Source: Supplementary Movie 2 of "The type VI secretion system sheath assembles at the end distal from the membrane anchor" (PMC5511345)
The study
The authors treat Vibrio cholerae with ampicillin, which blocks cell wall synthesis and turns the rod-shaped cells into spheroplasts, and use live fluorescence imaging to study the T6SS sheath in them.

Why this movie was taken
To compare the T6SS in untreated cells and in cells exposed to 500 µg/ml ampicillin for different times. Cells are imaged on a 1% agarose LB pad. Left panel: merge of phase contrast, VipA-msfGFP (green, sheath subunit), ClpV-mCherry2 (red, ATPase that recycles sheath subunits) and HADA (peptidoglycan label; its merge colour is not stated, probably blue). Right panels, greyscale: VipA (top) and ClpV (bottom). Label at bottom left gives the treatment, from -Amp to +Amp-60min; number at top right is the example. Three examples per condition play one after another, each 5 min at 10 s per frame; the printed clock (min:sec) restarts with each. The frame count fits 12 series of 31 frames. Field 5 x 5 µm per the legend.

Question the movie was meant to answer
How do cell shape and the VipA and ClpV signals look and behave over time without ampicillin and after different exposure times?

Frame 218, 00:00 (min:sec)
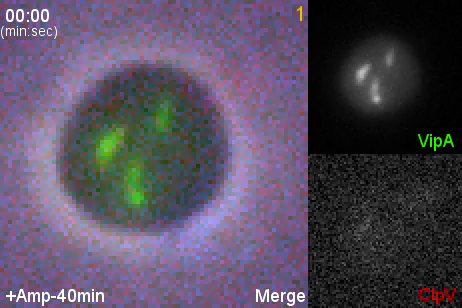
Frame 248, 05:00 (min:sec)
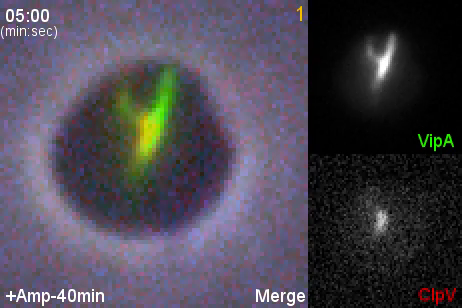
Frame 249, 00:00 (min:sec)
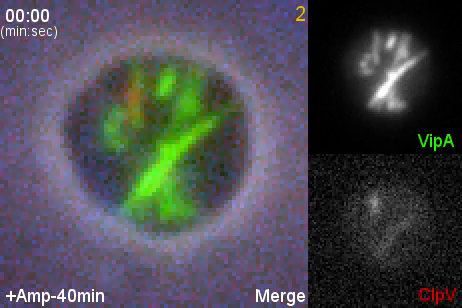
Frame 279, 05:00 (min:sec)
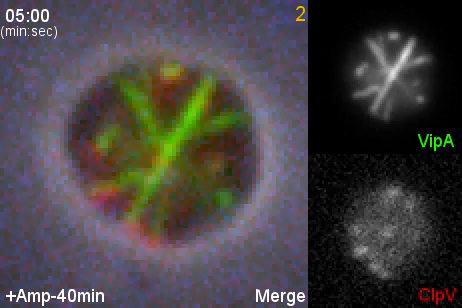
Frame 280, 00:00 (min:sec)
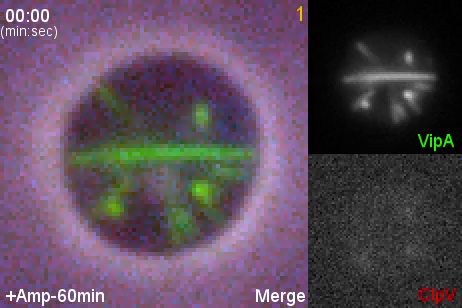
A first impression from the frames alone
Spheroplast contracts and rebuilds sheaths on nearly the same line several times in 5 min. Seen: the rim-to-rim VipA line is thick and ClpV-lined by 00:10, carries ClpV foci at 01:00, spans the cell again by 01:50, has a ClpV-rich thick segment on one half around 03:50-04:30, and spans the cell at 05:00 with nearly unchanged position and angle. Established: subunits released by ClpV can be reused. Inference: an anchor complex or a tight anchor cluster is being reused in a cell with little detectable wall. Repeat firing from a fixed site would mean the membrane complex survives both contraction and wall loss. Neighbouring or opposed machines sharing one line could look the same.

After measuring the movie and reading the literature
Overlapping secretion sheaths mimic one site firing repeatedly
In one cholera cell that had lost most of its wall, a bright line of secretion-machine sheath seems to fire and rebuild several times in five minutes, but measurements show at most one partial rebuild and a line that then stays put while other sheaths probably come and go on top of it.

The type VI sheath assembles from an anchored baseplate, contracts, and is dismantled by ClpV. The first reader saw one rim-to-rim line in a 40 min ampicillin spheroplast apparently fire and rebuild several times and suggested that one anchor is reused without much wall. The decisive tests, a labelled anchor and fast 3D imaging, cannot be run here, and everything below concerns one cell.

Part of the observation is real. ClpV marks the line in several episodes, and the line spans the cell near 120 s and at 300 s. Drift and repeated frames are excluded.

The repeated rebuilding is not. Lower-half contrast falls from 71 grey levels to 31 after the first contraction and recovers to about 55 by 120 s: one partial rebuild at most. From 110 s to 300 s it never drops below 45, although the upper half goes through its strongest ClpV episode. The same measure falls to near zero when a line really disappears in a 60 min cell. So the line at 05:00 had persisted, and a second contracted strand disassembling on its upper half is the simplest reading. The early line also differs in angle, 48 degrees against mostly 60-68 later.

Repeated ClpV episodes along a line are ordinary in these cells. In this one, 95% of 150 test chords have at least two, and the median chord has two or three in 5 of 6 spheroplasts; the line of interest has two. The count depends on threshold and chords overlap.

Several measurements cut against a clean story. ClpV also rises on the lower half at 170-200 s without a VipA gap, local contrast late in the series is closer to the dim period at one position, and the rotated comparison does not register the dip. The opposite polarity of the first two sheaths is inferred from saturated 10 s frames and a three-point front. Reuse of an anchor or tight cluster at the upper-right rim for two sheaths stays possible (about 30%).

The paper appears to print this cell's first 40 s in Fig. 1b, warns that wild-type spheroplast sheaths are hard to resolve, and shows no repeat firing in Figs 1-5. Repeated sheath assembly at one site is already reported in P. aeruginosa and E. coli. What would be new is reuse in wall-depleted V. cholerae, which this movie leaves untested.

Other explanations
1. One anchor fires repeatedly and explains the whole sequence (about 10%). For: site reuse is established in E. coli and P. aeruginosa; the upper-right half has at least two ClpV episodes. Against: apparent opposite polarity, early angle change, and the last 'rebuild' is persistence.
2. Reuse of one anchor or tight cluster at the upper-right rim for at least two sheaths (about 30%; compatible with the best explanation). For: upper-half ClpV at 40-100 s and 220-280 s. Against: end position moves about 0.1 um, below resolution, so neighbours cannot be excluded.
3. A full line contracts at 170-200 s and is replaced within a frame or two (about 10%). For: lower-half ClpV 27-42. Against: no VipA gap, while regrowth over 2.5 um at the paper's 30-38 nm/s needs over 60 s.
4. Long chords co-linear by chance in a crowded disc (contributing, about 50%). For: a check chord counts. Sheath starts were not simulated.
5. Static aggregates on the line (about 10% for part). For: bright lower-left focus lasting over 100 s. Against: ClpV and pattern change.
6. Drift or repeated frames (under 2%): checks.

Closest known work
Nearest: PMC6657622 (opened, passages), P. aeruginosa: 'several rounds of assembly-contraction of TssB-sheaths were detected at the same site'. Same phenomenon, with a labelled baseplate and walled cells.
PMC4632598 (opened, passages), review of E. coli work: TssM/TssL foci are static and 'the T6SS sheath polymerizes from these stable complexes repeatedly'.
PMC6745524 (opened, passages): P. aeruginosa TssA1 can stay for another round at the same site; V. cholerae TagA reappears repeatedly at the distal-end site.
PMC4604203 (opened, passages): E. coli TssF/TssK static foci through the sheath cycle.
PMC4594159 (opened, passages), Serratia; PMC10618060 (search abstract; keyword read empty): firing site varies between events. PMC7545191 (keyword read empty).
Left as new: only whether reuse occurs in wall-depleted V. cholerae spheroplasts. My searches found no test of it and this movie does not supply one.

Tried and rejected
Chord fit per frame: gives angle, cannot separate strands. Fixed-line kymographs: limited by saturation and foci on the line. Ridge-presence test: passes in the dim period, so replaced by the contrast measure of checks, which has a positive control. First positive control was placed on the wrong row and is void; repeated in a check. First ClpV chord count used a looser threshold and gave medians 2-3 in 5 of 6 cells; a check gives stricter thresholds. Pattern correlation: cannot separate persistence from rebuilding, and in 40 min example 3 a rotation beats in-place. Random-site simulation of sheath starts not done: single starts could not be called reliably.

